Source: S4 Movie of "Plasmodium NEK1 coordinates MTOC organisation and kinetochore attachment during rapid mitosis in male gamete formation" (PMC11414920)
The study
The authors follow where the NIMA-related kinase NEK1 is through the parasite life cycle, and test what it does during male gamete formation, when a male gametocyte replicates its genome from 1N to 8N in rapid closed mitoses within minutes of activation.

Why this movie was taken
It is one of a set comparing NEK1 in real time with markers of other structures. A live male gametocyte, from a cross of two tagged parasite lines, is filmed 1 to 2 min after activation. Green is NEK1-GFP; red is EB1-mCherry, a protein that binds spindle microtubules; blue is DNA (Hoechst). No knockdown is described for this line. Single merged panel, widefield fluorescence, 63x objective. The file has 3 frames; the paper says time-lapse images were taken at 5 s intervals, but no clock or scale bar is printed in the frames. The signals fade somewhat through bleaching.

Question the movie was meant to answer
Where is NEK1 relative to the spindle marker EB1 and the DNA, and does this arrangement change over time?

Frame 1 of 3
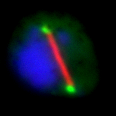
The male gametocyte has already built a full bipolar spindle and parked NEK1 at both of its poles. In *P. berghei*, activation is known to drive three rounds of genome replication and spindle formation within about 6 to 8 min, with the nuclear envelope intact throughout (PMC12092005). Each spindle is organised by a two-part microtubule-organising centre: an outer cytoplasmic part builds basal bodies for the future flagella, and an inner nuclear part lies at each spindle pole (PMC8789139). This movie asks whether NEK1 belongs to the poles, the microtubules or the chromatin, and whether it moves among them.

Here EB1 coats one continuous, straight bundle of microtubules, and NEK1 caps each end as a compact focus, overlapping EB1 only slightly where the microtubules meet the pole; the two foci lie about 0.7 of a cell diameter apart. A faint EB1 pool fills the DNA-rich nucleus, as expected of a nuclear protein. NEK1 does not detectably mark the shaft or concentrate on DNA; a weaker pool is diffuse in the cytoplasm. The genome is mostly one large mass alongside the spindle, which fits spindles known to run just inside the nuclear membrane (PMC7340582). At 1 to 2 min after activation this is probably the first spindle, its duplicated poles already far apart. Widefield resolution cannot tell whether NEK1 sits on the inner or outer part of the organising centre.

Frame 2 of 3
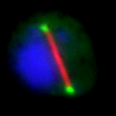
The spindle holds its bipolar form, with NEK1 still at both ends, and the poles are moving slightly further apart. The two NEK1 foci are about 4% more widely spaced than before, and they have shifted in opposite directions along the spindle axis, so drift of the whole cell cannot explain the change. The pole beside the small separate DNA body moves most, and that body moves with it, so this end of the nucleus may be shifting as a unit. In other gametocytes of this study filmed at the same stage, NEK1-capped poles move steadily apart, so microtubule growth or sliding is the likelier reading here; a small tilt of the spindle could still give the same projected change over one interval.

EB1 still coats an unbroken shaft between the poles. Its signal drops most on the half nearer the small DNA body and hardly at all mid-shaft; even bleaching would dim the whole shaft alike, so EB1 has thinned there or that half has moved slightly out of focus. NEK1 has not spread along the microtubules or onto the DNA, so it remains a pole component over this interval. The DNA is still largely one mass beside the spindle, so the pole movement has no visible matching separation of the genome.

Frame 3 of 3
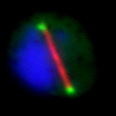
The spindle is probably still lengthening, and NEK1 travels with its poles. The two NEK1 foci are again about 4% further apart, a second rise in the same direction, and now span nearly 0.8 of the cell diameter. Tilt alone could mimic the whole change only if the spindle had started more than 20 degrees out of the focal plane and swung flat within these three frames, so real elongation is more likely than it was after one interval. Almost all the movement is now at the pole beside the small DNA body. It moves more than twice as far as that body while the nearby cell edge stays almost still, so drift explains little of it, and because it moves partly sideways the axis turns about two degrees. The opposite pole hardly moves, perhaps because it already lies close to the cell edge.

EB1 lines an unbroken shaft with its peak mid-spindle, so the microtubules still connect the poles. Growth or sliding of microtubules could drive the elongation; this movie cannot separate them. The arm of DNA that already reached beside the moving pole becomes brighter, perhaps from nuclear reshaping or focus, but the genome has not split. Across all three frames, NEK1 remains a pole protein, next to EB1 and not concentrated on the shaft or chromatin.

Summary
On activation, a male gametocyte replicates its genome three times within 6 to 8 min inside an intact nucleus (PMC12092005), building a new set of spindles each time. Each spindle needs an organising centre at either pole, and in this cell NEK1 marks both poles. From the first frame (about 0 s), EB1 coats one straight, continuous microtubule bundle capped at each end by a NEK1 focus, with a weak NEK1 pool in the cytoplasm and a faint EB1 pool in the nucleus. By frame 2 (nominally 5 s) the foci are about 4% further apart, and by frame 3 (nominally 10 s) about 8% overall, from 0.71 to 0.78 of the cell diameter. The EB1 shaft lengthens similarly and stays unbroken. One pole, beside a small separate DNA body, does most of the moving. The spindle is therefore probably elongating by microtubule growth or sliding. A tilt change of over 20 degrees could mimic this, but other gametocytes of this study show the same pole separation from much shorter spindles, and one with a kinetochore marker slows as it reaches a similar length. The genome stays mostly one mass alongside the spindle, with no division into two sets. At 1 to 2 min after activation this is probably the first spindle (PMC8789139), late in its elongation. The times assume consecutive 5 s frames.

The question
NEK1 sits at the two ends of the EB1-coated spindle, overlapping EB1 only slightly where microtubules meet the pole. It is not concentrated along the shaft or on DNA, though one focus lies near the genome's edge. All three frames show this, so the movie answers the location question clearly for this cell and stage. It answers the change question partly: the arrangement holds for about 10 s while the poles probably separate slightly. It does not show NEK1 arriving, the poles first separating, the spindle dividing, later spindles or exit from mitosis. Without a separate marker for each part, and in widefield, it cannot place NEK1 on the inner or outer part of the organising centre.

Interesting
1. EB1 lines the whole bundle and by the last frame peaks mid-spindle. Full-length binding is expected: *Plasmodium* EB1 binds the microtubule lattice and does not track growing tips (PMC10199041). The central peak is less clear. It could mark overlapping microtubules from the two poles, or kinetochores, which EB1 closely colocalises with (PMC10499817), or be partly focus. Imaging EB1, NDC80 and tubulin together by expansion microscopy at this spindle length would distinguish them.

2. The spindle lengthens with no matching genome split. This fits other work: kinetochores lie along the spindle and separate into two foci by about 3 min (PMC7340582), while chromosomes are not condensed or segregated until the end of the third mitosis (PMC10199041). In this study's NEK1 and NDC80 movie, the kinetochore signal parts while Hoechst still shows one mass. Bulk DNA is therefore a poor guide to segregation here. Whether kinetochores had begun to part in this cell is unknown; NDC80 imaged in three dimensions would show it and exclude tilt.

3. A small, faint DNA body persists across the spindle from the main mass in all frames. In the first two frames a faint EB1 signal coincides with it and then fades. That favours a nuclear lobe, with the spindle running through the nucleus between lobes, and male gametocyte nuclei are known to be highly lobed (PMC8789139). Light from the nearby spindle and from Hoechst may contribute, so organelle DNA is not excluded. Nuclear-envelope and apicoplast or mitochondrial markers would settle this.

